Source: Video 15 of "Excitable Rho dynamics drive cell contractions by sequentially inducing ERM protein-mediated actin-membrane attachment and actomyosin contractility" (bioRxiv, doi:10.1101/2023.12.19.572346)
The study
The authors film fluorescent reporters in sparsely plated HT-HUVEC (hTERT-immortalised human umbilical vein endothelial cells) and use drugs to test how the small GTPase Rho and proteins downstream of it affect cell shape and edge movement.

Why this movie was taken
It is a drug test on already adhered cells. Nocodazole depolymerises microtubules, which releases the Rho activator GEF-H1; Cpd31 inhibits the kinases SLK and LOK, which activate ERM proteins (actin-membrane linkers). All cells stably express the RhoB sensor; only its localisation (YFP channel, shown dark on a light background) is displayed, to make cells visible, so darkness is not a readout of Rho activity. Four fields, left to right: control (imaging solution, LIS); nocodazole 15 µM, at 15 and 45 min; nocodazole 15 µM plus Cpd31 5 µM, together at 15 min; nocodazole at 15 min, then Cpd31 at 45 min. Widefield, 10x objective, 1 frame per min, 0 to 134 min. Scale bar 100 µm according to the video legend.

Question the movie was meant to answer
Do cell shape and the area covered by cells change after each addition, and do the four conditions differ?

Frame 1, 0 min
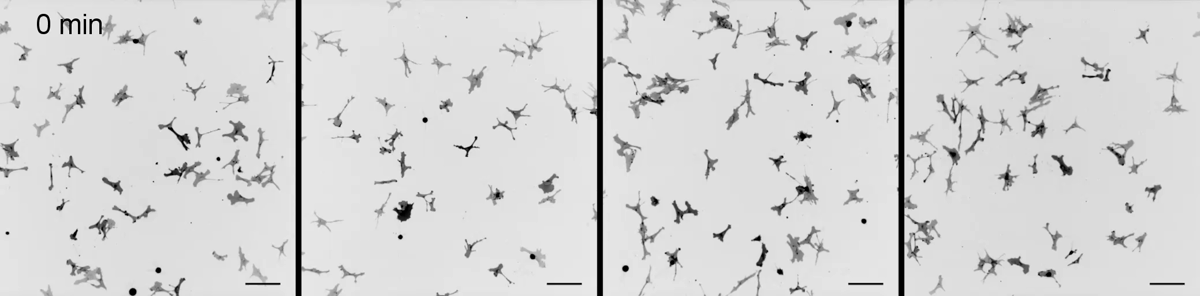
Sparsely plated endothelial cells are holding their shape through a balance: Rac- and Cdc42-driven actin pushes protrusions outward, while Rho, through ROCK and myosin II, pulls edges in. Microtubules help set that balance because they hold GEF-H1 inactive. Nocodazole should release it, raise Rho activity and contract the cells. Activated SLK and LOK phosphorylate ERM proteins, which tie cortical actin to the membrane, so Cpd31 tests whether that link is needed for the area loss, either from the start or to maintain it once established.

No drug has been added yet, so all four fields show the baseline. The cells are adhered but not fully spread: most are stellate or spindle-shaped, with a compact body and several arms, and few have a broad lamella. With so few neighbours, their edges are mostly free to extend or retract, although some cells touch in short chains or clusters. Long, thin, sometimes beaded processes are probably trailing tails or partly retracted arms, and small round bodies may be detached or dying cells. Cells differ in darkness because of sensor expression and thickness, not Rho activity. Density and starting shape also vary between fields, so each field is best compared with its own start.

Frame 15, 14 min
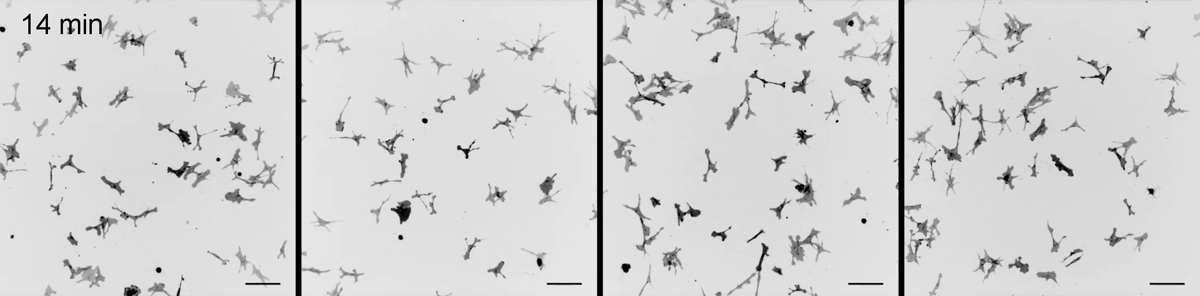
The cells are in a dynamic steady state before any drug: individual arms advance and withdraw, but bodies mostly stay put and covered area stays within about 3% of its start in every field. In the third field, one of two dark cells joined by a narrow bridge broadens one tip into a rounded lamella while its other arm thins to a spike, so protrusion is controlled locally within a single cell, probably by Rac-driven actin at that tip. Nearby, a thin process linking two cells is lost within about the first 8 minutes, and a beaded strand beside them shortens over the same time. This supports the earlier guess that such strands are retracting tails or arms, probably pulled in by Rho-ROCK-myosin contraction once adhesion fails.

Baseline change can also involve a whole cell: one short-armed cell in the right-hand field draws in and is a compact body by 14 min, and a pale cell lying against a round body in the first nocodazole field loses most of its spread area. Single retractions or roundings after drug addition will therefore not be evidence of an effect; a drug response should appear as a coordinated shift across many cells.

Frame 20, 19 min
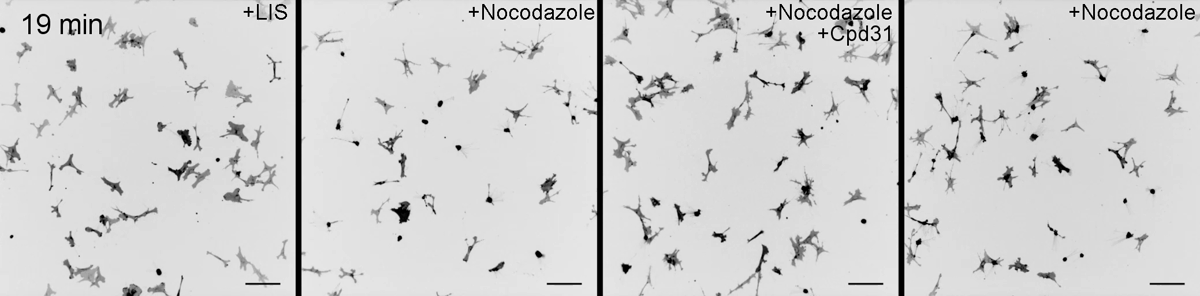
Nocodazole triggers a coordinated contraction within minutes, the multi-cell shift that baseline arm turnover did not show. In both nocodazole-only fields, stellate cells start pulling in about 1 to 2 minutes after addition. By 19 min many are compact bodies, some with fine strands left around them, probably retraction fibres still anchored at old adhesions. They look darker because the same sensor is packed into a thicker cell. The control cells keep their arms and spread area, so adding fluid alone does not explain this.

The speed fits microtubule loss freeing GEF-H1, with Rho-ROCK driving myosin II, though none of these is measured here. The response is uneven: some neighbours remain spread, perhaps because of differences in microtubule stability or adhesion.

With Cpd31 added together, some cells also contract: one three-armed cell narrows to a spindle by 16 min. However, fewer seem to round up fully and many keep broad arms. Blocking ERM activation may be limiting the collapse, but it is too early to separate this from delay or starting differences.

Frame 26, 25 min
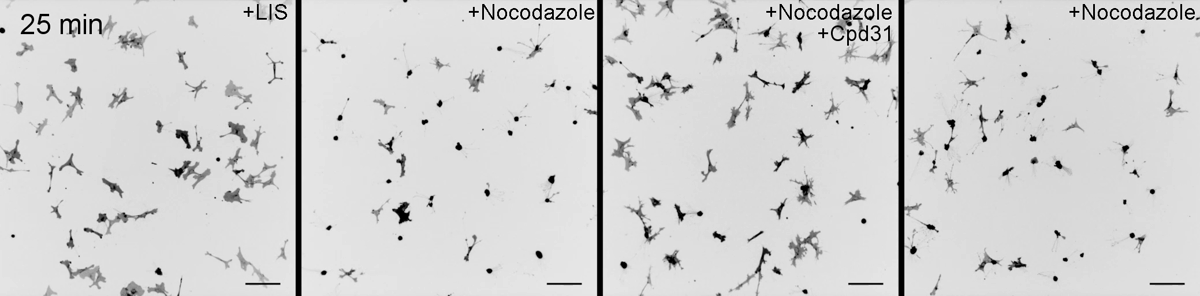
Nocodazole keeps collapsing the endothelial cells one after another, and covered area in the two nocodazole-only fields is now only about half of its starting value. Individual cells contract fast once they yield: two small elongated cells in the right-hand nocodazole field become compact bodies by about 22 min, and a broad multi-armed group holds until 23 min, then condenses within a minute or two. That looks like a threshold, probably where rising myosin tension exceeds what the adhesions can hold.

Where cells are joined, the link outlasts the grip on the substrate. The upper cell of a chain lets go at its far end, leaving a fan of retraction fibres, and is reeled in against its neighbour by 24 min, so contraction can also move cell bodies. A few pale stellate cells beside them barely change, so the response remains uneven.

With Cpd31 present, most cells still keep arms 10 minutes after addition and the field has lost only about an eighth of its area. Full collapse is not abolished, though: the dark cell that had made a rounded lamella is a ball by 22 min, with fine fibres stretching back to its neighbour. This strengthens the case that SLK/LOK activity promotes collapse in most cells, although a slower response remains possible.

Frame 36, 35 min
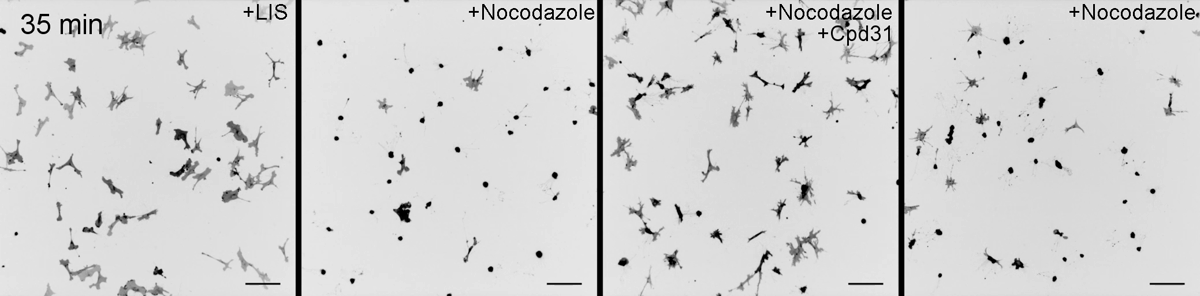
Nocodazole contraction is nearing its limit, as the late-yielding endothelial cells round up and most cells in both nocodazole-only fields are now compact. One elongated cell in the right-hand field becomes a ball by about 27 to 28 min, leaving a fan of retraction fibres that then fades. A concave-edged, multi-armed cell holds until 33 min and collapses to a spindle by 35 min, which again suggests tension building until adhesions fail. Cells joined in a chain condense into one column, so their contacts still hold.

Some shrunken cells change outline from frame to frame, turning lobed before compacting again. This is probably blebbing, where high cortical tension detaches membrane from actin, though the resolution cannot confirm it. A few pale stellate cells still resist.

With Cpd31, a few cells narrow and darken, including a triangular cell that becomes a spindle, but most keep arms 20 minutes after addition. Simple delay now looks less likely, while the control stays spread.

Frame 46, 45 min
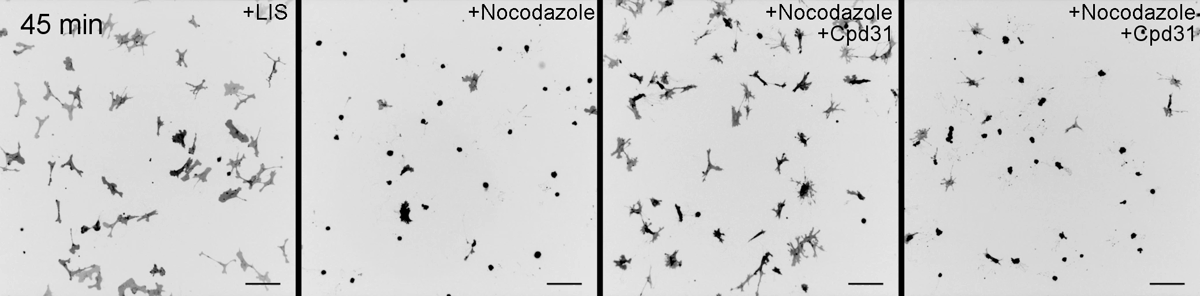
Nocodazole has brought the endothelial cells to a contracted plateau: nearly all the cells able to collapse have done so, and covered area has levelled off at about 40% of its start in the first nocodazole-only field and 30% in the right-hand one. In the first field, the last holdouts give way. A dark cluster that was still angular at 35 min condenses by about 42 min into a lobed column whose cells stay together, and an armed cell above it pulls in.

The compact cells are not inert. In the right-hand field, two of them push out broad, pale, thin fringes from about 37 to 39 min, then pull them back into dense bodies by about 44 to 45 min. Protrusion can thus still start without microtubules, but the new edge does not last, so the small area is probably actively maintained by contraction. Other outlines shift between round, pointed and lobed, which fits blebbing.

Cpd31 reaches the right-hand field only now, so these brief fringes are its pre-treatment baseline. One pale, resistant three-armed cell lengthens a thin process at 43 to 44 min, and a compact cell sprouts a small fork, so single extensions cannot be credited to the drug; reversal would need many cells to respread and stay spread. The first nocodazole-only field, re-dosed without Cpd31, is the comparison.

Cells given both drugs together mostly keep their arms after 30 minutes, making simple delay still less likely.

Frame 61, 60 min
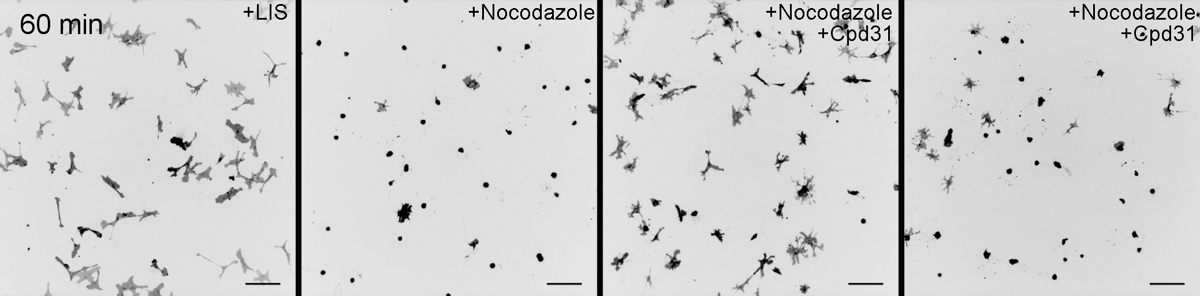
Cpd31 allows some contracted endothelial cells to spread and stay spread although nocodazole is still present, so the collapsed state is not irreversible. In the right-hand field, a few dark, compact cells push out a pale, thin lobe on one side, the first within about 3 to 5 minutes of addition. The lobes broaden, then split into several arms, and by 58 to 60 min at least three of these cells are stellate.

Two of the three had already made such lobes under nocodazole alone and lost them within minutes, and the third had begun to sprout. What is new is that the lobes persist, which suggests Cpd31 acts less by starting protrusion than by preventing its withdrawal. In other cells, a bleb is thought to retract once a cortex reforms beneath and attaches to its membrane (PMC4632591), so weaker ERM anchoring could explain this; neither ERM nor tension is measured here. The later split into arms suggests contraction still carves the edge.

The reversal is small so far: covered area rises by only a few percent of its starting value, most compact cells stay rounded, and one elongated cell collapses at 58 to 60 min. The re-dosed nocodazole-only cells shrink slightly further, so spontaneous recovery is less likely. With both drugs together, most cells keep arms, and one that rounded soon after addition has short arms again, though an elongated cell contracts late. Control cells remain spread.

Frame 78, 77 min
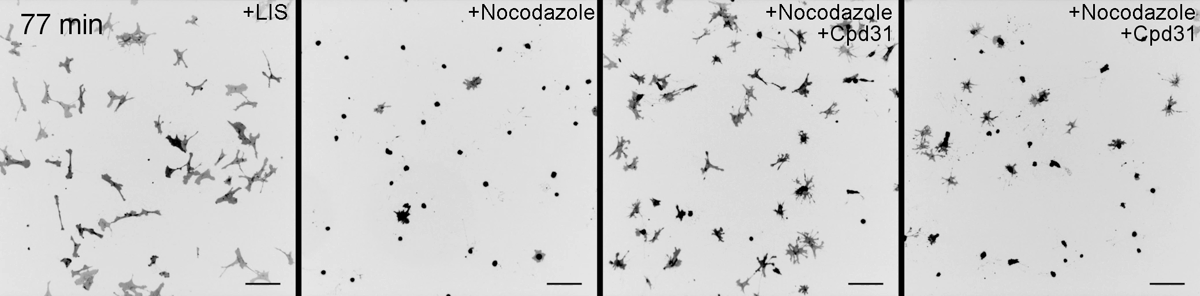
Cpd31 is still releasing contracted endothelial cells one at a time, so the reversal is slow and staggered rather than a single early burst. In the right-hand field, covered area has climbed to about 40% of its start, and several compact cells first push out a pale, thin lobe at about 66 to 71 min, more than 20 minutes after the drug. One lobe grows steadily and roughens into short arms by 77 min; a joined column spreads from one end while the rest stays condensed. The lobe-to-arms sequence repeats, suggesting that the cortex yields at one site, actin protrusion widens the opening, and remaining contractility then carves it. The varied lag probably reflects differences in tension or residual adhesion.

Other compact cells only change outline without net spreading, so recovery remains partial. In the nocodazole-only field, a pale fringe appears around one dense round body from about 64 to 66 min and persists. A pale spread cell lay against that body before the drug, so the fringe is probably that cell respreading beneath it; spontaneous respreading is possible but much rarer. Most cells given both drugs stay armed, but the elongated cell that had been shortening finishes as a ball by about 67 min, so Cpd31 does not fully block collapse. Control cells stay spread.

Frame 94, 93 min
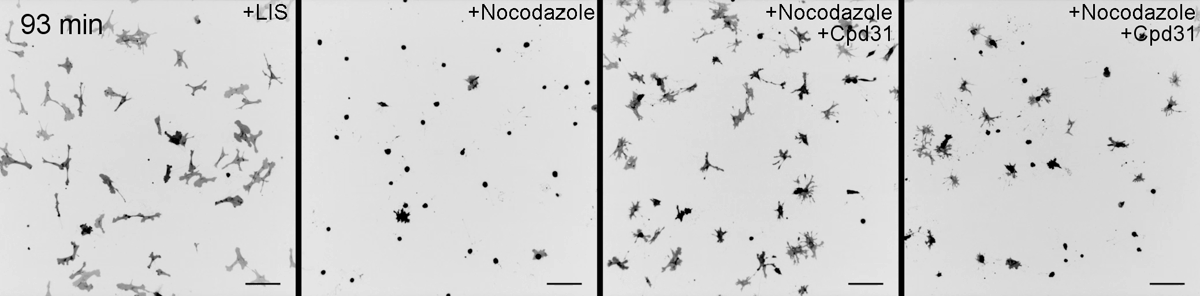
Contraction and respreading are now pulling the drug-treated fields further apart: covered area is near 45% of its start where Cpd31 was added late and still rising, but near 31% and still falling with nocodazole alone. With Cpd31 added late, more compact endothelial cells reopen: two neighbours near the middle of the right-hand field go from dense bodies to short-armed stars by about 88 to 93 min, and the joined column sends out more arms. Recruitment this long after addition supports staggered, cell-by-cell release, probably as each cortex yields to actin protrusion. Several cells still stay round.

Nocodazole alone still favours contraction. A pale stellate cell that had resisted for over an hour condenses into a dense body within about 2 minutes at 82 to 83 min, then draws in its remaining arms to become a small dark spindle by about 91 min. Resistance can thus be only a delay, ended by sudden failure. The lobed cluster gains short projections and the fringed cell keeps its fringe, but nearly all single cells remain round.

Most cells given both drugs together keep their arms, and a dark cell that had balled up early now turns lobed against its neighbour. Control cells only remodel locally: one extends an arm into contact with a spindle-shaped neighbour, while a dark two-armed cell pulls in, so net spreading is little changed.

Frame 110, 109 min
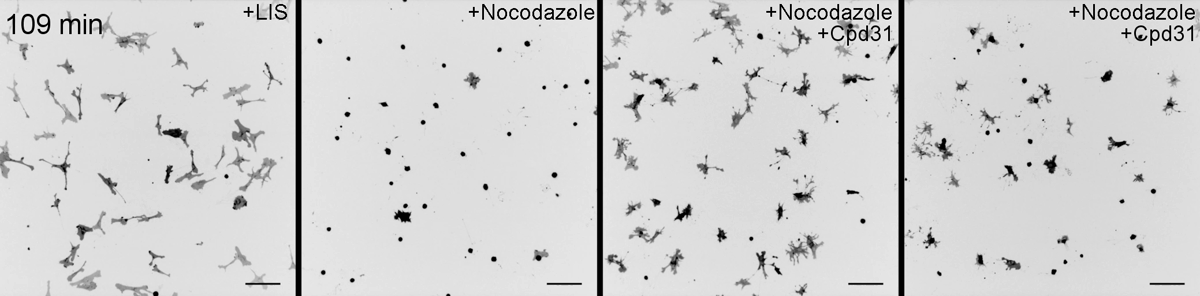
Late Cpd31 keeps most reopened endothelial cells open, but recruitment is slower: covered area in the right-hand field rises only from about 45% to 48% of its start. Reopened cells rework their arms: one dark cell near the middle grows broader and more jagged, and the dense joined column shrinks as its pale arms persist. New protrusion is not always kept. A compact cell low in the field extends a pale lobe from about 99 to 107 min, then starts pulling it back, as another nearby opens one at about 107 min. Reopening thus remains a contest between protrusion and contraction, and several cells stay round more than an hour after Cpd31, perhaps with too little adhesion to hold a new edge.

Nocodazole alone still holds nearly all single cells compact. Its lobed cluster shows little net spreading, so last interval's short projections did not begin a recovery. Most cells given both drugs together stay stellate, but one three-armed cell shortens its arms, and a spindle-shaped cell becomes a ball within about a minute at 99 to 100 min, so contractility is clearly not abolished.

Control cells show normal turnover: one long cell's broad lamella tapers while a spindle-shaped neighbour sprouts thin branches from about 98 min, without collective contraction.

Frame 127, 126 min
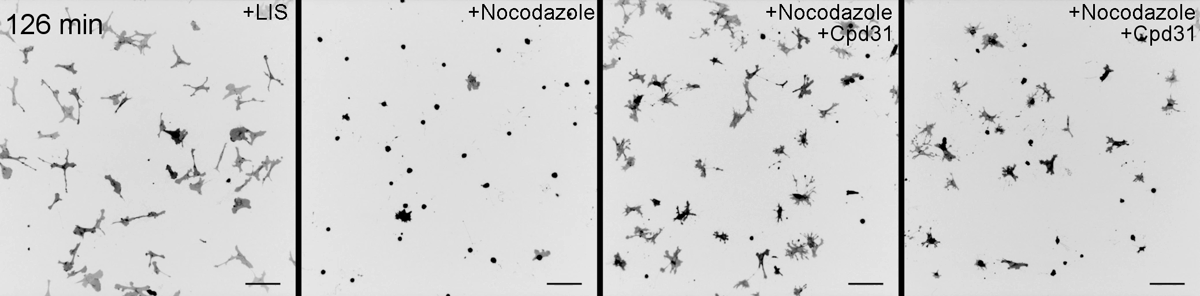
Cpd31 is still letting contracted endothelial cells reopen 80 minutes after its addition, slowly and with reversals. In the right-hand field, a dense cell in the upper right that was already lobed at 109 min stretches out, pushes a thin lobe from one end at about 118 to 122 min and splits it into short arms by 126 min. A small round cell near the middle opens into a short-armed star by about 123 min. In contrast, a cell low in the field spreads from its lobe into a pale star by about 118 min, then darkens and draws in by 126 min. Opening is therefore not a one-way switch; protrusion still works against remaining tension, and the newly angular cells stay dark, so probably thick and only partly spread. Several neighbours stay round.

Nocodazole-only cells show almost no matching change: single cells stay compact, apart from one that turns lobed, and the cluster stays dense, so time alone does not explain the repeated reopening. Most cells given both drugs together keep their arms.

Control cells still balance local gains and losses. The long cell's tapered end rebuilds a lobed lamella and its spindle-shaped neighbour broadens at one end, while two other elongated cells shorten by about 120 min without becoming balls. This is uncoordinated turnover, unlike nocodazole's collective collapse.

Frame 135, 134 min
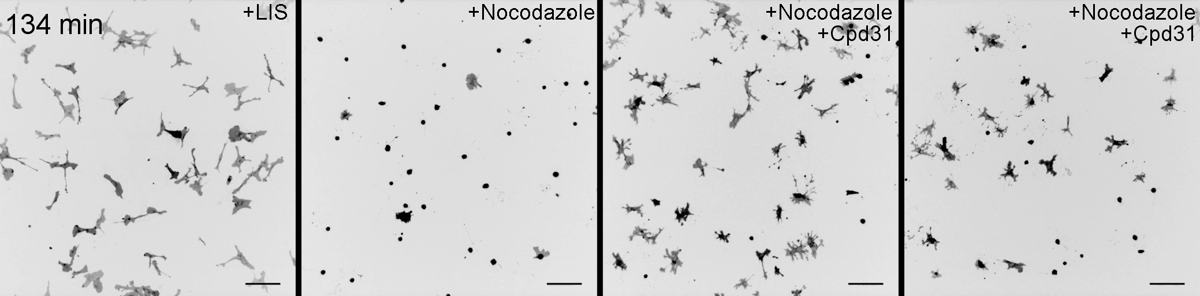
Cpd31 is still loosening contracted endothelial cells at the end of the recording, though not every opening lasts. In the right-hand field, a compact cell near the middle turns lobed from about 130 min and stays so, without yet showing a thin lamella, so this may be early release or renewed blebbing. A dark, reopened cell below it pushes one arm outward while its others persist. On the far side, another compact cell spreads a pale fringe at about 130 min but is dense again by 134 min, and the star that had begun to draw in is now a compact body. Several neighbours stay round.

Nocodazole alone also lets one small, dense cell open: lobed at 126 min, it becomes a paler, short-armed star by about 129 min and remains so. Time alone can thus reopen an occasional cell, probably where tension falls or adhesion recovers, but most single cells remain compact.

Most cells given both drugs together keep their arms, and control cells stay spread. Overall, covered area ends near its starting value in control, at about 31% with nocodazole, at about 82% with early Cpd31, and at about 52% with late Cpd31, up from about 31% when Cpd31 was added. That fits SLK/LOK, probably through ERM, helping to reach and maintain contraction, though ERM activity and inhibitor specificity are untested here.

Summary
Sparse endothelial cells set their spread area by balancing actin-driven protrusion against Rho-ROCK-myosin contraction; microtubules restrain contraction by holding GEF-H1 inactive. From 0 to 14 min, covered area was steady in all fields while single arms came and went and an occasional cell rounded. Within 1 to 2 minutes of nocodazole at 15 min, cells in both nocodazole-only fields began contracting; area fell to about half by 25 min and to 30 to 40% by 45 min, with a few resistant cells. Where Cpd31 was added with nocodazole, area settled near 82%; most cells kept arms to 134 min, although a few rounded up, early or late. Where Cpd31 followed at 45 min, compact cells reopened one by one from about 48 to 50 min, first as a thin lobe and then as a short-armed star, raising area from about 31% to 52%; some openings reversed and many cells never opened. Control cells turned over locally without collapsing. Cpd31 probably acts by weakening ERM links between actin and membrane, but neither Rho, ERM nor tension was measured here. Lower RhoA is not the obvious explanation: in epithelial cells, loss of LOK and SLK raises active RhoA (PMC10830128).

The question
Yes: cell shape and covered area change after drug addition, and the conditions differ. Control cells stay spread (0 versus 134 min). Nocodazole collapses most cells (25 and 60 min), and re-dosing gives little recovery (area about 31% of start at 134 min): only about two of 29 compact bodies followed from 44 min reopened. Cpd31 given with nocodazole largely prevents the area loss (25, 60, 134 min); given later, it partly reverses it (60, 93, 134 min), with about nine of 23 compact bodies open at the end. The movie answers clearly for direction, timing and approximate size, but only partly for mechanism and generality: there is one field per condition with different starting densities, no Cpd31-alone field, and no test that Cpd31 acts through SLK/LOK and ERM.

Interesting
1. Cells yield at very different times: some within minutes, some abruptly after long resistance, one condensing only at 82 to 83 min. This could mean collapse has a threshold where tension exceeds adhesion. The spread in timing is certain; the threshold is a guess. Test: traction force microscopy with a paxillin marker, while varying fibronectin density.

2. Two collapsed cells opened pale lobes under nocodazole alone (37 to 44 min) and lost them; after Cpd31 the same cells opened again and became lasting stars. Cpd31 may stop new edges being pulled back rather than start them. Sure of the sequence in these cells, unsure how general it is. Test: measure lobe frequency and lifetime with and without Cpd31, with an ezrin reporter.

3. Cells with nocodazole plus Cpd31 become stars with many short arms (93, 134 min), whereas control cells more often carry a few long processes. Resistant cells already gained short arms under nocodazole alone (35 min), so microtubule loss is the likelier cause, though Cpd31 may add to it. Moderately sure of the shape difference. Test: count arms with Cpd31 alone, and after nocodazole washout.

4. Joined cells condensed into a column, and one was reeled toward its neighbour (24 min). Cell-cell contacts may outlast substrate grip under high tension. Fairly sure they stayed together; the junction type is unknown. Test: image VE-cadherin, then block it or remove calcium.

